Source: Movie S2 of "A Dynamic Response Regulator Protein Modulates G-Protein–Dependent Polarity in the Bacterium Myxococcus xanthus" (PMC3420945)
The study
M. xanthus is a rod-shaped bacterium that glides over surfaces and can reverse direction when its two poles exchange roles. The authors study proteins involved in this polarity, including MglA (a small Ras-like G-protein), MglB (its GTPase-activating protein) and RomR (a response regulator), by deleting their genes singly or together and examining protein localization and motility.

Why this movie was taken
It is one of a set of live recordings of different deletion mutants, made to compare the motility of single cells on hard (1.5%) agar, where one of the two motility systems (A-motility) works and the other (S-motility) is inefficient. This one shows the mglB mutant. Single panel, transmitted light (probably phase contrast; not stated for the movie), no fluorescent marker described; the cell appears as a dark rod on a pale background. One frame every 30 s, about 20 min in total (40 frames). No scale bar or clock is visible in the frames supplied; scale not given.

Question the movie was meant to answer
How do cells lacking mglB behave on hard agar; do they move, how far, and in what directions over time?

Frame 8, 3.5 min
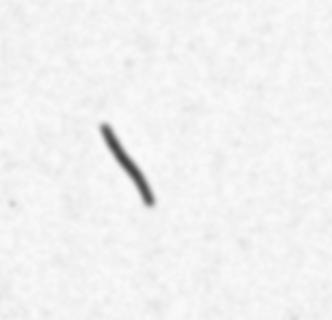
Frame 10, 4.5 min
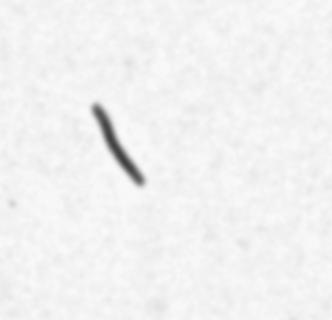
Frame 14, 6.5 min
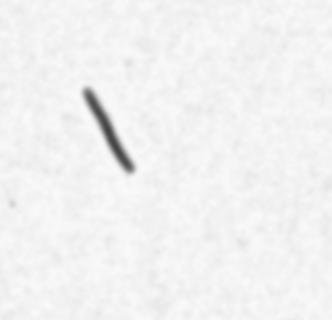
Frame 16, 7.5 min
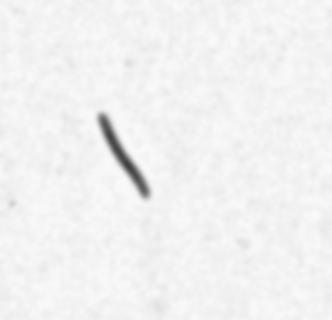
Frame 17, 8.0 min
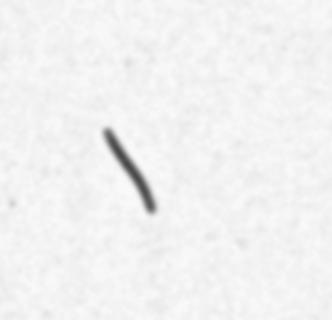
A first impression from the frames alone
Sawtooth speed: a burst soon after each reversal, then decay toward the next turn. Seen: after the first and third reversals the cell takes near-peak steps within a minute. After the second it peaks between about 13.5 and 15 min. Each of the three completed runs is slow in its last minute or more. The first run peaks after a slow start but has a mid-run dip, so the pattern is not a smooth decay. Inference: thrust may be reset by a polarity switch and then run down, for instance as complexes accumulate at the lagging end where MglB would normally inactivate MglA, or as the rear pole regains activity. The notes treat each slowing separately; the repeated asymmetry between slow entry and fast exit is a distinct feature. Loss of substrate grip alone would not obviously make the exit fast over the same ground.

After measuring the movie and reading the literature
Slow into the turn, fast out, inconsistently
One gliding bacterium lacking MglB, shuttling by about one body length, left two of its three turns faster than it arrived but did the opposite at the third, so a repeating "burst then run-down" speed cycle is not established by this movie.

The decisive tests are missing or negative. No wild type, second mglB cell or motor marker was filmed, and the two tests I could run do not support a sawtooth: shuffling steps within runs gives p = 0.20, and flipping runs in time ranks the real data 5th of 16.

A Myxococcus cell without MglB swings along one short track. Both ends agree with the centroid, length is constant and debris moves about a pixel, so its speed changes are real. The first reader saw a burst after each reversal, then decline. At 2 of 3 turns, both at the upper end, the cell leaves faster than it arrives (3.8 to 15.0 and 6.8 to 21.3 px per step; the second contrast shrinks to 10.2 versus 15.7-21.3 once the turning step is not counted as entry). At the lower turn it arrives at 13.4, jitters for about 1.5 min and leaves at 5.4. None of the 3 completed runs declines steadily: one has two humps, one is a plateau, one starts slower than it ends.

I prefer a simpler description: slowing near both ends and, on average, faster downward travel. The evidence is mixed. Direction plus position fits far better than time since reversal alone (AICc 103.6 versus 121.5), but adding a sawtooth term gives the lowest value, 100.9, and adding time since reversal gives 101.2. Downward run 2 beats upward run 1 in 6 of 6 position bins but run 3 in only 3 of 6. Pole, ground and chance cannot be separated in one cell.

The other three movies show cells that barely move. Figure 6 shows one mglB and two mglB frz-on cells through five turns; by eye, 5 of 5 are slower before than after, though decay afterwards is inconsistent. These are selected examples. For mglB proper the total is 3 of 4 turns in two cells. The paper does not plot this; it reports hyper-reversal and cumulated distance.

The proposed mechanism is essentially published. PMC2907295 describes one-cell-length pendulum motion in mglB, with AglZ clusters collecting at the lagging end until the machinery flips; PMC6876712 attributes it to failed disassembly. Runs of 1.14-1.22 cell lengths fit. That this slows the entry and drives the exit is my inference and is untested. What may be new is only the speed shape around a turn; I found none in the passages read, and older velocity work was not reachable.

Verdict: a real but inconsistent asymmetry within known pendulum gliding; cause unknown; modest interest.

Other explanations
(1) Reversal-linked slow-in/fast-out from complexes not dismantled at the lagging end and re-engaged in the other direction. For: 2 of 3 turns here; 5 of 5 turns by eye in Fig. 6B-D (3 selected cells, 2 of them mglB frz-on); sawtooth term lowers AICc by 2.7; PMC2907295 reports AglZ clusters at the lagging end at reversal in MglA-Q82L and, unpublished, mglB. Against: lower turn opposite; p = 0.20 and rank 5 of 16; no motor marker, no wild type. Likelihood 0.25.
(2) Local ground or slime. For: upper turns lie within 8 px of each other and lower ones within a few px; path retraced within 0.5 px. Against as sole cause: the upper end is slow in and fast out over the same ground; a direction-dependent ground effect is not excluded. Likelihood 0.12.
(3) Chance speed fluctuation with only three turns. For: p = 0.20, rank 5 of 16. Against: Fig. 6 readings agree with each other, though selected. Likelihood 0.16.
(4) Drift, tracking or splice artefact: rejected, below 0.02.

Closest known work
Nearest, opened: PMC2907295: mglB cells have WT velocities (unpublished data), reverse after about one cell length at about 10 per hour ("pendulum"); AglZ clusters accumulate at the lagging end and a threshold there is proposed to flip the machinery. Same: mutant, run length, and in essence the first reader's complex-accumulation idea. Left as new: only the shape of speed around a turn, which I did not find in the passages read; its figures were not viewed. PMC6876712 (opened by keyword): pendulum motion of one cell length from impaired Agl-Glt disassembly; no within-run speed found. PMC10803039 (by keyword): reversal model, no reversal-aligned speed found. PMC4014417 (by keyword): motor speed falls with load. PMC3441718 (by keyword): mglB hyper-reversal. PMC4731782 (not opened): pili-driven tracking. Spormann & Kaiser 1995 was not returned by the search, so older velocity work is unchecked.

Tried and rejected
Drift, splicing and segmentation error. Time since reversal alone (AICc 121.5) and position alone (115.2) as sole predictors. Averaged post-minus-pre speed (+5.9 px per step) as proof of a sawtooth: not distinguishable from shuffled or time-flipped runs. Other movies as replicates: their cells do not run. One coding slip found on review: the 1.9 px turning step at the second upper turn was assigned to the upward run; corrected by hand for the means, models not refitted.

